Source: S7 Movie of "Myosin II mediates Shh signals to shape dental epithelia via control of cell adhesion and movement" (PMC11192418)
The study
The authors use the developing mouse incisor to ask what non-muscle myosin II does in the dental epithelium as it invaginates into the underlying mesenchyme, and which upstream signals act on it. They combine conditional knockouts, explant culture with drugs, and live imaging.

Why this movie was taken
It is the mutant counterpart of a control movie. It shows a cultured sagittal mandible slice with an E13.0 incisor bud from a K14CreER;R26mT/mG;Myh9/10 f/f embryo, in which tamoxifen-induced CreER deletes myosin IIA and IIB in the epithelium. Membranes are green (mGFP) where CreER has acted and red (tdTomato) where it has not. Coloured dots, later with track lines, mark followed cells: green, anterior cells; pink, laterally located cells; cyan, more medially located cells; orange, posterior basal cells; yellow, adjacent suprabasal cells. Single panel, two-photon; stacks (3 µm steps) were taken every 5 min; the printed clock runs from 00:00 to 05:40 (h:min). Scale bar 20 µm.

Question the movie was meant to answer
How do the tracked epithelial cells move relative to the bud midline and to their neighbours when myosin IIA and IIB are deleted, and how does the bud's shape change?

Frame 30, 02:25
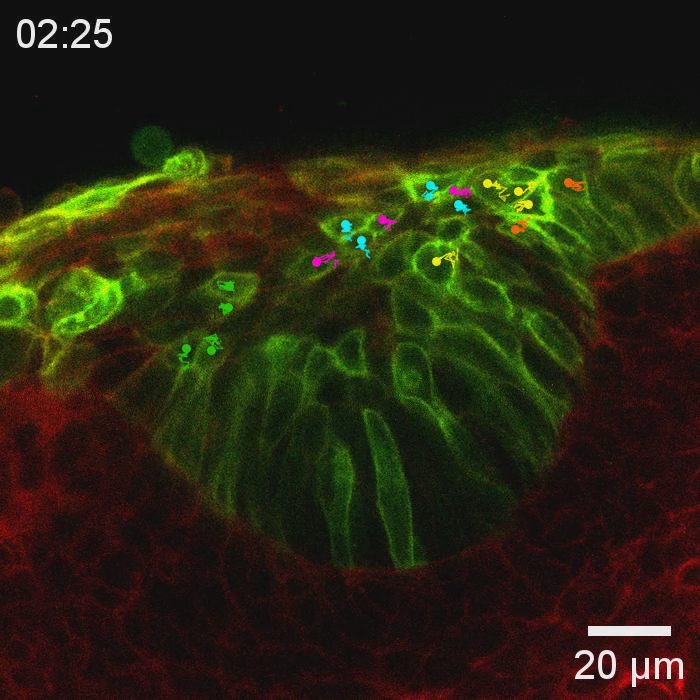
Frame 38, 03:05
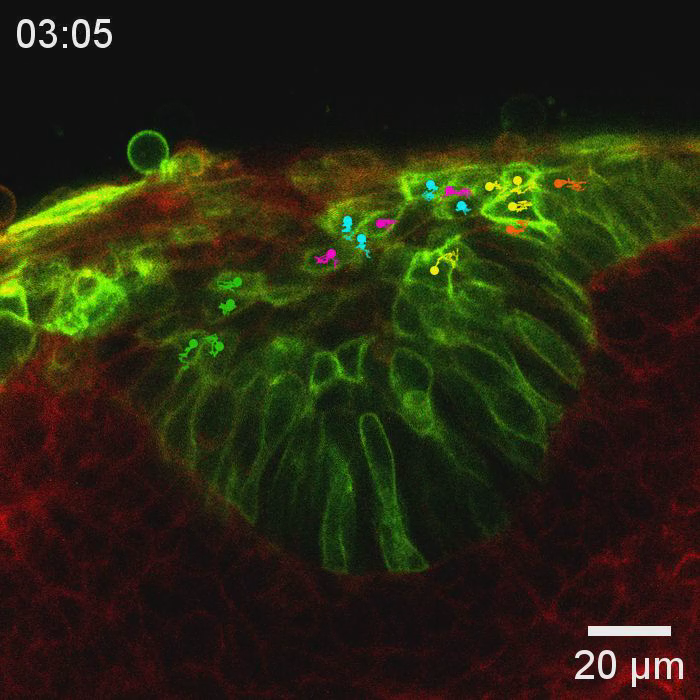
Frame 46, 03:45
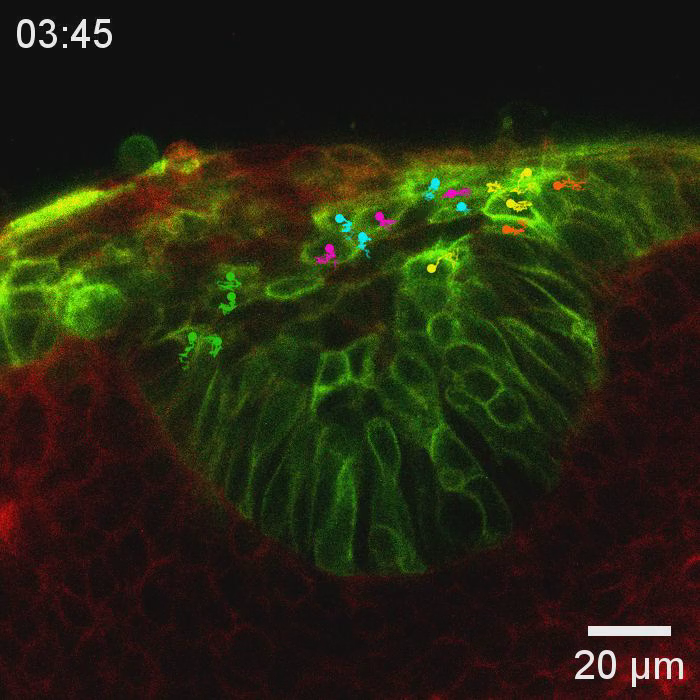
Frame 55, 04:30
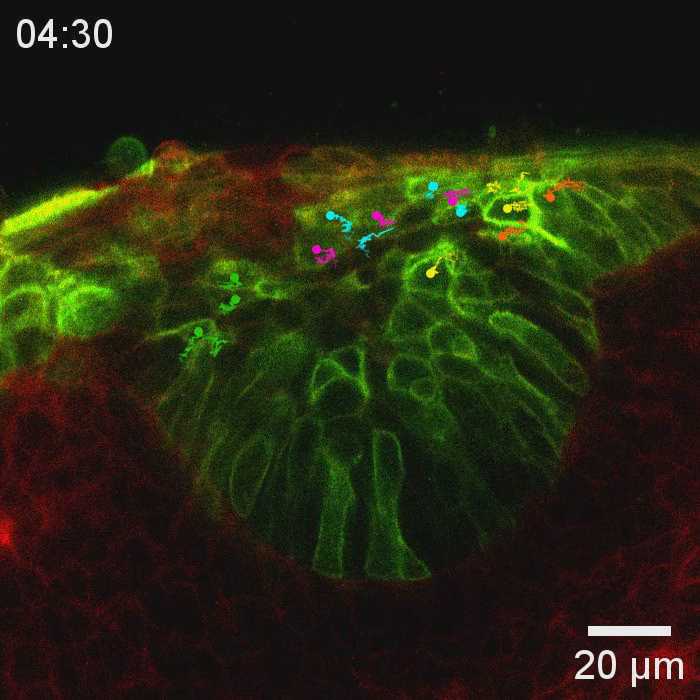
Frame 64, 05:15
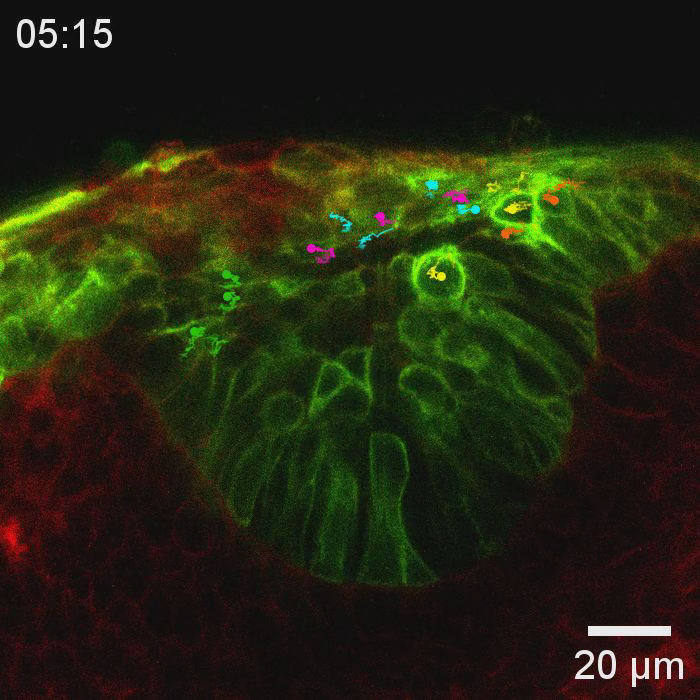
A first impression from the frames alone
Inward packing is gained in a short pulse, then fully relaxes, like a ratchet that does not catch. Frames and notes: the outer lateral spacing falls from about 37 to 32 µm between 02:25 and 03:05, stays near 32 µm to 03:45, then widens to 38-39 µm by 05:40, beyond the start. Loss of myosin IIA/IIB is expected to weaken force generation. This sequence suggests instead that some force remains but the shortened state is not held. In other epithelia, lasting shape change needs stabilised junctional actomyosin. Inference: the mutant may lack tension memory more than motility. A passive push by neighbours, or sheet sliding through the optical plane, could mimic it.

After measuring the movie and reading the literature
Squeeze-and-release in one cell pair, no ratchet shown
In one tooth bud lacking two myosins, two outer marked cells seem to draw together and part again, but their outlines show at most a small squeeze, with most of the later parting on one side, so this movie does not show a failing ratchet.

As the incisor bud sinks inward, cells above it converge on the midline and narrow its mouth. In a bud lacking myosin IIA and IIB, the first reader saw the two outermost pink-marked cells come together and part, and proposed a ratchet that fails to catch.

What that claim needs is mostly missing. There is one excursion, in one pair, in the one mutant movie; no equal-length control; no tension measurement; no 3D outlines. Shuffled steps give as deep a dip in 7% of runs.

The dot distances are real: 37.3 µm at 2:00-2:25, 32.1 µm at 3:05-3:45, still 32.2 µm to 4:20, and 38.5 µm at the end. The cells themselves are less clear. On the left, the dot moves in by 3.3 µm and the outer wall by about 1 µm. From about 3:20 that wall drifts outward while the dot stays put, then jumps back. The outline test cuts both ways: in the clearest band the dot is off-centre before frame 38 and centred afterwards, so the inward step looks like re-centring in a changing outline, but the outline midpoint does shift inward briefly, and lower bands disagree. On the right, the cell can no longer be outlined after about frame 43; flow supports about 2 µm inward and only part of the return.

Image flow that ignores the dots finds an approach of about 3 µm and later widening, mostly by the left side moving outward, 4.4 against 1.3 µm. The same flow under-reads known motion in the control, so it neither proves nor excludes a modest contraction.

The control's outer pink pair shortens from 26.6 to 14.8 µm without reversal (1 of 1), but ends at frame 34, before the mutant reverses; over 36 frames the mutant pair dips by only 1.3 µm. Other control pairs dip by up to 3.9 µm, some from merged tracks.

The paper already reports the general behaviour: unchanged speed, less efficiency, turning back (Fig 5m-q), with looping tracks in two further mutants (S6 Fig). Some IIA/IIB signal remains in the mutant epithelium (S2 Fig). The ratchet idea has its nearest counted case in fly junctions without Rab35. What is left as new is one pair's time course.

I conclude that wandering, re-centring of one marker and one-sided drift best explain it (about 65%). A small passive or bulk squeeze is the main rival (25%); a failed ratchet is about 7%. The mechanism is untested. Three-dimensional outlines of all mouth cells in several mutants and equal-length controls would decide.

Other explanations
1. Small real transient tissue approach, from passive push, slice deformation or cell spreading, about 25%. FOR: whole-pair flow; brief midpoint shift; lower-bud points also shift left by 7-15 px with a 2-5% apparent x-compression that partly reverses. AGAINST: that compression explains only about 1-2 µm; left wall shows no held state; left and right reverse differently.
2. Failed ratchet / lost tension memory (first reader), about 7%. FOR: approach, hold and widening in dots and partly in flow; precedent for contractile steps that reverse when Rab35 is lost. AGAINST: one event, one non-neighbouring pair 32-38 µm apart; a hold of more than an hour; no repeated pulses; null p 0.07; no tension measured. S2 Fig shows some remaining IIA/IIB signal in the mutant epithelium, so residual myosin is possible.
3. Cells moving through the optical plane, part of the best reading: left outline sharpens at frames 36-38, one cyan dot ends at about 55 and another at about 60. Not tested: only one plane per time is shown.
4. Frame-wide registration or focus artefact, about 3%: sharpness varies smoothly (0.031-0.039), green intensity stable.

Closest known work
PMC11192418 (source, opened): same movie; reports preserved speed, lost persistence and reversals. Left as new: only the time course of one pair. PMC5589913 (Rab35 ratchet in Drosophila, opened at passages): nearest to the proposed idea; control-like contractile steps followed by reversals, counted in hundreds of junctions over minutes; differs in gene, tissue, scale. PMC4784948 (tooth suprabasal canopy, opened at passages): intercalation contracts the canopy; cuts recoil; blebbistatin blocks bending; no pulses and no genetic loss. PMC10171865 (mouse gastrulation ratchet-like constriction, opened at passages): ratchet in mouse, apical area of ingressing cells. PMC7403717, PMC4445457, PMC8061695, PMC7217937: search openings only.

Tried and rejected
My first reading, that the left dot was simply misplaced during the plateau, was narrowed: the outline test finds it centred then and off-centre before. Automatic tracking confused heads with trails at frames 37-41; a new-pixel cue was added and frames checked by eye. Merged tracks (C1/C2; control CR/CT and O1/O2) were not relied on. Cluster-edge and right-wall detection were noisy. OpenCV absent; TV-L1 flow used. Drug movies S8-S11 not opened: they contain no myosin knockout.

